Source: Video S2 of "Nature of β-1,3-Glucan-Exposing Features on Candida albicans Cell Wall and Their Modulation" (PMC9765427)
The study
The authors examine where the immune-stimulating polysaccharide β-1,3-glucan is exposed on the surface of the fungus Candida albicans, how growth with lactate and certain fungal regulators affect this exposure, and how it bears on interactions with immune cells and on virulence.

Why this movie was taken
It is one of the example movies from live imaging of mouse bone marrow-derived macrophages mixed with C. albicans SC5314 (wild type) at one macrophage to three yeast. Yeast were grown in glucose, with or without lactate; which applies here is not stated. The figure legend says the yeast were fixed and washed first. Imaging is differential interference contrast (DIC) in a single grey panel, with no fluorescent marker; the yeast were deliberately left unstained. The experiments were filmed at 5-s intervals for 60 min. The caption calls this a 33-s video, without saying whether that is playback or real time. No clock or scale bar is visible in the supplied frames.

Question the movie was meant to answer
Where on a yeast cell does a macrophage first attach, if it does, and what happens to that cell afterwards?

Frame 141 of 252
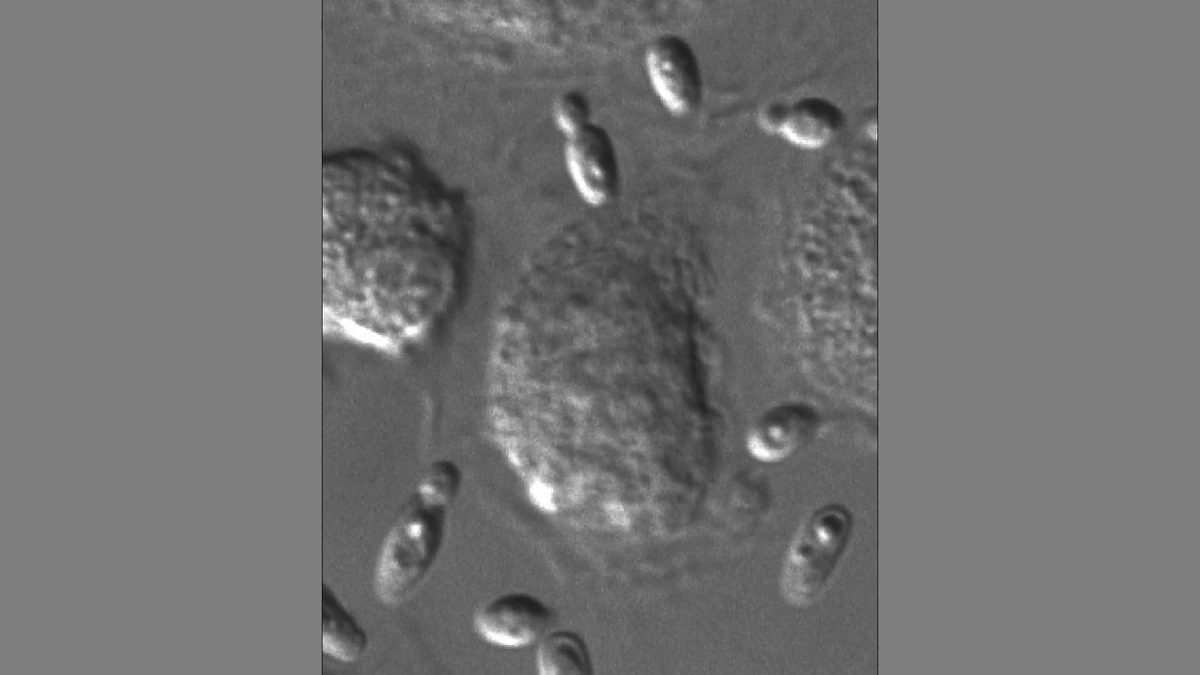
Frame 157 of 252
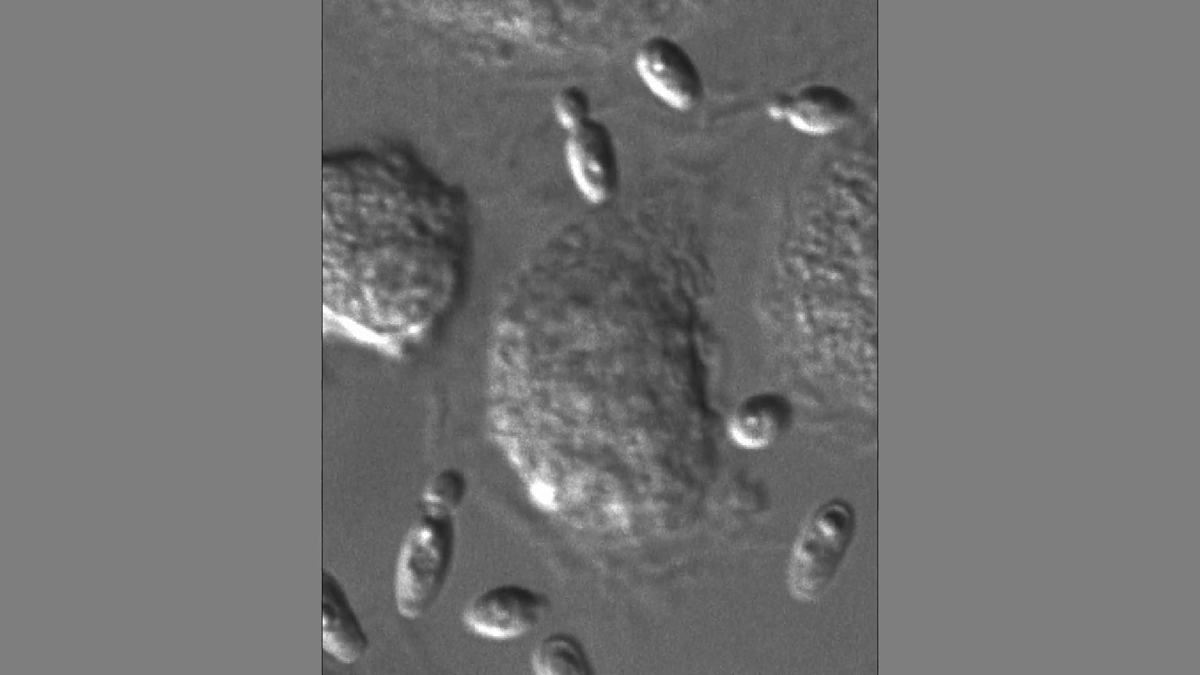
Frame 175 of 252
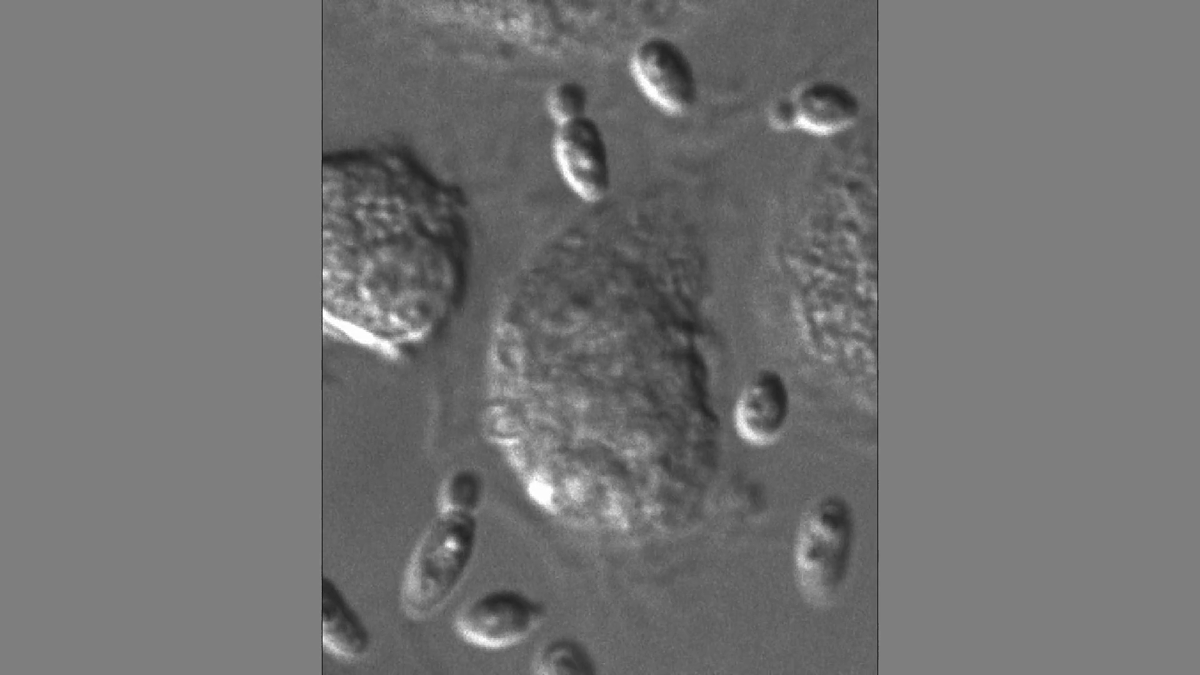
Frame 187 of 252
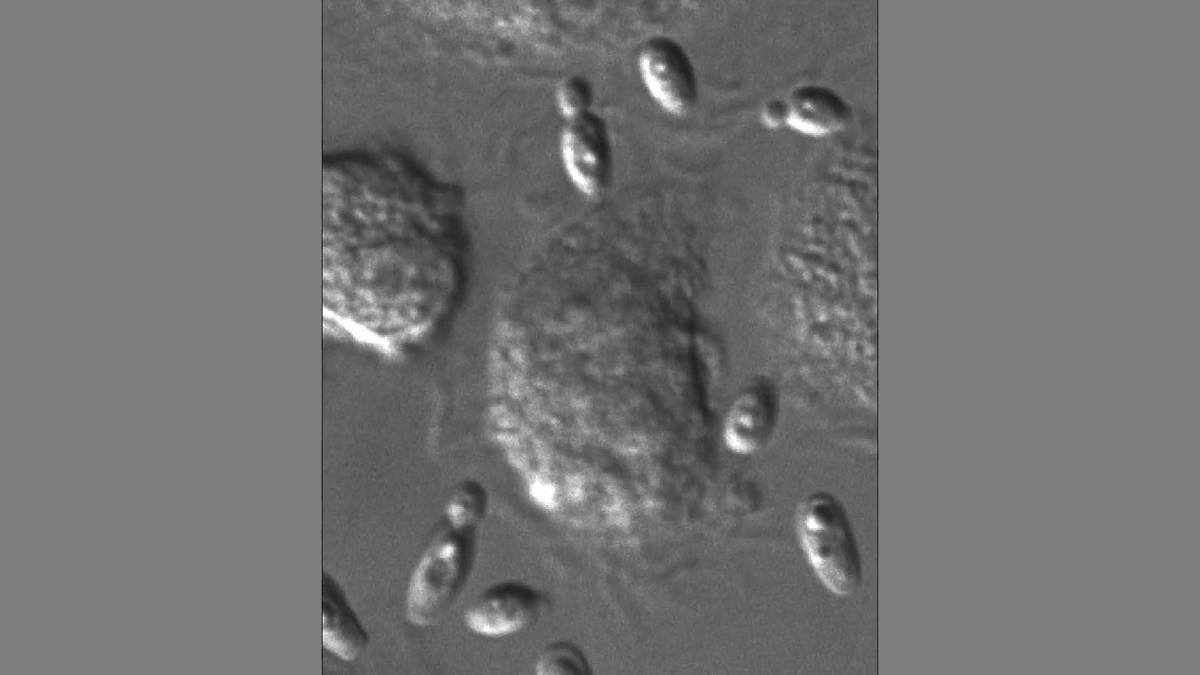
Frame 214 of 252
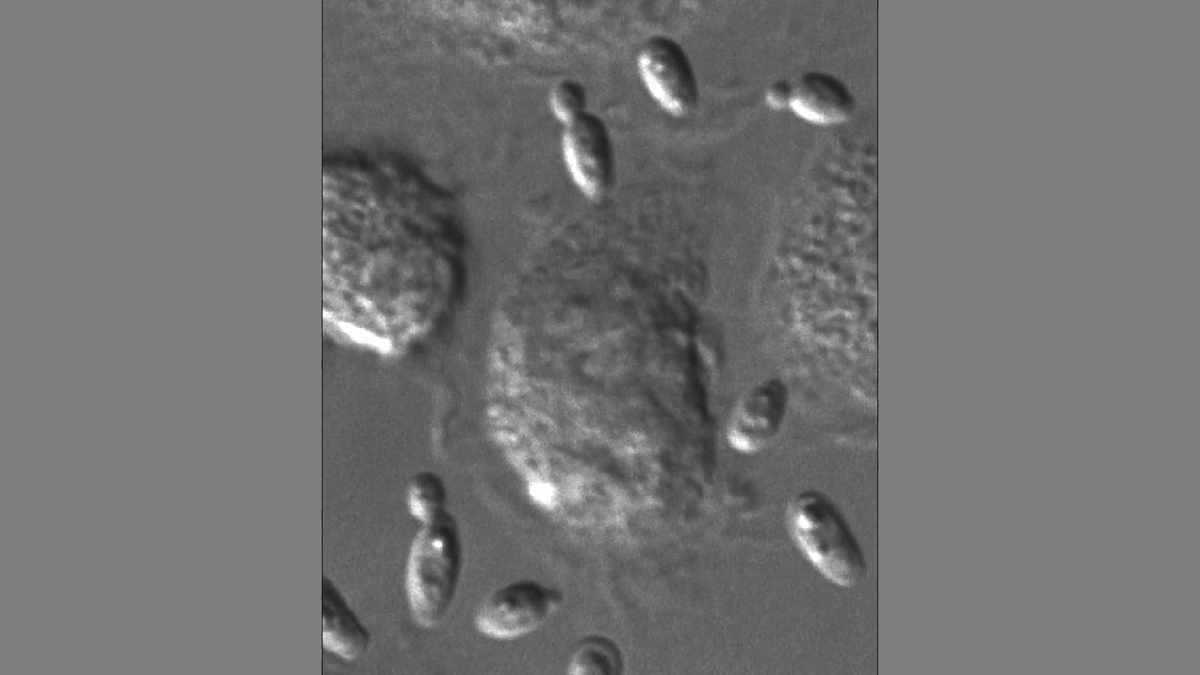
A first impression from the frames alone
A yeast pivots about its non-bud pole at a macrophage edge, with no cup following. Seen: the mother's far pole becomes the quiet end of the pair from about frame 141 while the bud keeps swinging; before that the pair turned nearer its middle and slid along the margin. No membrane climbs the yeast by the end. Established: phagocytic receptors must engage over a spreading contact to build a cup, and in other work glucan is concentrated at bud and birth scars. Inference: this could be point adhesion at an old scar or birth pole that stalls before receptor engagement spreads. Friction at one spot on the dish is the main alternative.

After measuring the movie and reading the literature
Immune cell holds yeast at its far end
One budded yeast touching a macrophage becomes restrained in the half away from its bud, as the authors' own caption says, but it swings about a point inside the mother cell rather than its tip, and the movie ends before any engulfment.

A macrophage that meets a yeast must first hold it, then wrap it. The first reader suspected holding without wrapping: a budded yeast pivoting about the end opposite its bud.

Three checks limit this. The pole is not the pivot. The other macrophage movie, Video S1, shows no matching shift before or around attachment (0 of 1; tracking afterwards is unreliable). And an unlabelled single-plane movie cannot test contact, receptors or scars.

What is seen, in 1 of 7 tracked yeast, is a restraint. Around frames 134-144 the mother's far pole, at the macrophage margin, quietens from 3.7 to 1.4 pixels per frame while the bud keeps moving (2.4 to 2.7). The centre of rotation shifts into the mother's half: in 56-frame windows 8 of 18 pass a fixed threshold, against 0 of 79 for the six other yeast. Two trackers agree, and the only cut is at frame 56/57.

The details differ from the first report. Simulated yeast turning about the pole score near 1; this one scores 0.47 (0.39-0.55), so it turns about a point inside the mother, and its pole slides several pixels over tens of frames. The bud half was the quiet one in frames 95-140, and the pole was already quieter in frames 31-55, before reaching the margin. Over short windows at five-frame lag, other yeast also pass the threshold in 8 of 85. A quiet end alone therefore does not prove binding.

The best reading is a soft early attachment to the distal half of this mother. Friction on the dish, or on a thin sheet of macrophage, is the main rival. An old scar or stalled receptors are inference.

The source paper already says most of it. The Video S2 caption names this cell, 'top middle', as bound at its distal end before engulfment. Figure 2a makes the distal scar the commonest first-binding site; Figure 2b shows minutes to tens of minutes before uptake. About 9.5 minutes without a cup, if frames are 5 s apart, fits that spread. The nearest other paper opened, PMC3305454, gives 6.7 minutes on average, 95% within 15. 'Stalls' is not supported: the clip simply ends. The supplements opened, Fig. S1 and a mislabelled primer table, do not bear on it.

What is left as new is small: a measured shift of rotation centre in one cell, not repeated elsewhere.

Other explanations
1. Non-specific friction or stickiness of the mother's body on the dish or on a thin sheet of macrophage beneath it (about 25%). For: pivot inside the mother; a quiet end occurred earlier without evident margin contact (frames 31-55 and 95-140). Against: lasting shift follows arrival at the margin and is absent in long windows of six other yeast (0/79). Separating test (z-sections, flow, receptor block) cannot be run on this file.
2. The pole merely abuts the margin (about 4%). For: no cup, no correlated motion (weak test, the patch barely moves). Against: the pole swept freely along the same margin in 95-140, then stopped.
3. Tracking, focus, drift or splice artefact (about 1%). Against: two trackers agree, simulations recover known pivots, only cut at 56/57.
4. Stalled receptor spreading at an old scar: a special case of the best explanation; scar and receptors unseen, dwell not unusually long.

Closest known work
PMC9765427 (opened, source, nearest): same cell and same attachment site; does not measure motion or pivot.
PMC3305454 (opened): live video; wild-type C. albicans engulfed on average 6.7 +/- 0.3 min after contact, 95% within 15 min; end-on or side-on contact of hyphal cells alters speed. Same contact-to-uptake delay and role of orientation; differs in J774.1 cells and in not tracking target motion in the passages read.
PMC6687134 (opened): contact-to-engulfment time in BMDM, lengthened by loss of dectin-2, mincle or FcRgamma; no pivoting in passages read.
PMC2991294 and PMC5349612 (search openings only, not opened): zipper model; rotation tracking used to map adhesion on rolling cells.
Left as new: only the measured shift of rotation centre in one cell.

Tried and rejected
Simple threshold segmentation failed for faint yeast; templates lost angle on several comparison yeast, so silhouettes were used (a first version, a check, returned nothing). First simulation failed on missing angles, repeated. Patch flow was uninformative. The right-hand yeast by the macrophage was tracked in 120 frames only, so its contact is not judged. Reading the pivot shift as a general sign of attachment is rejected: Video S1 does not show it.

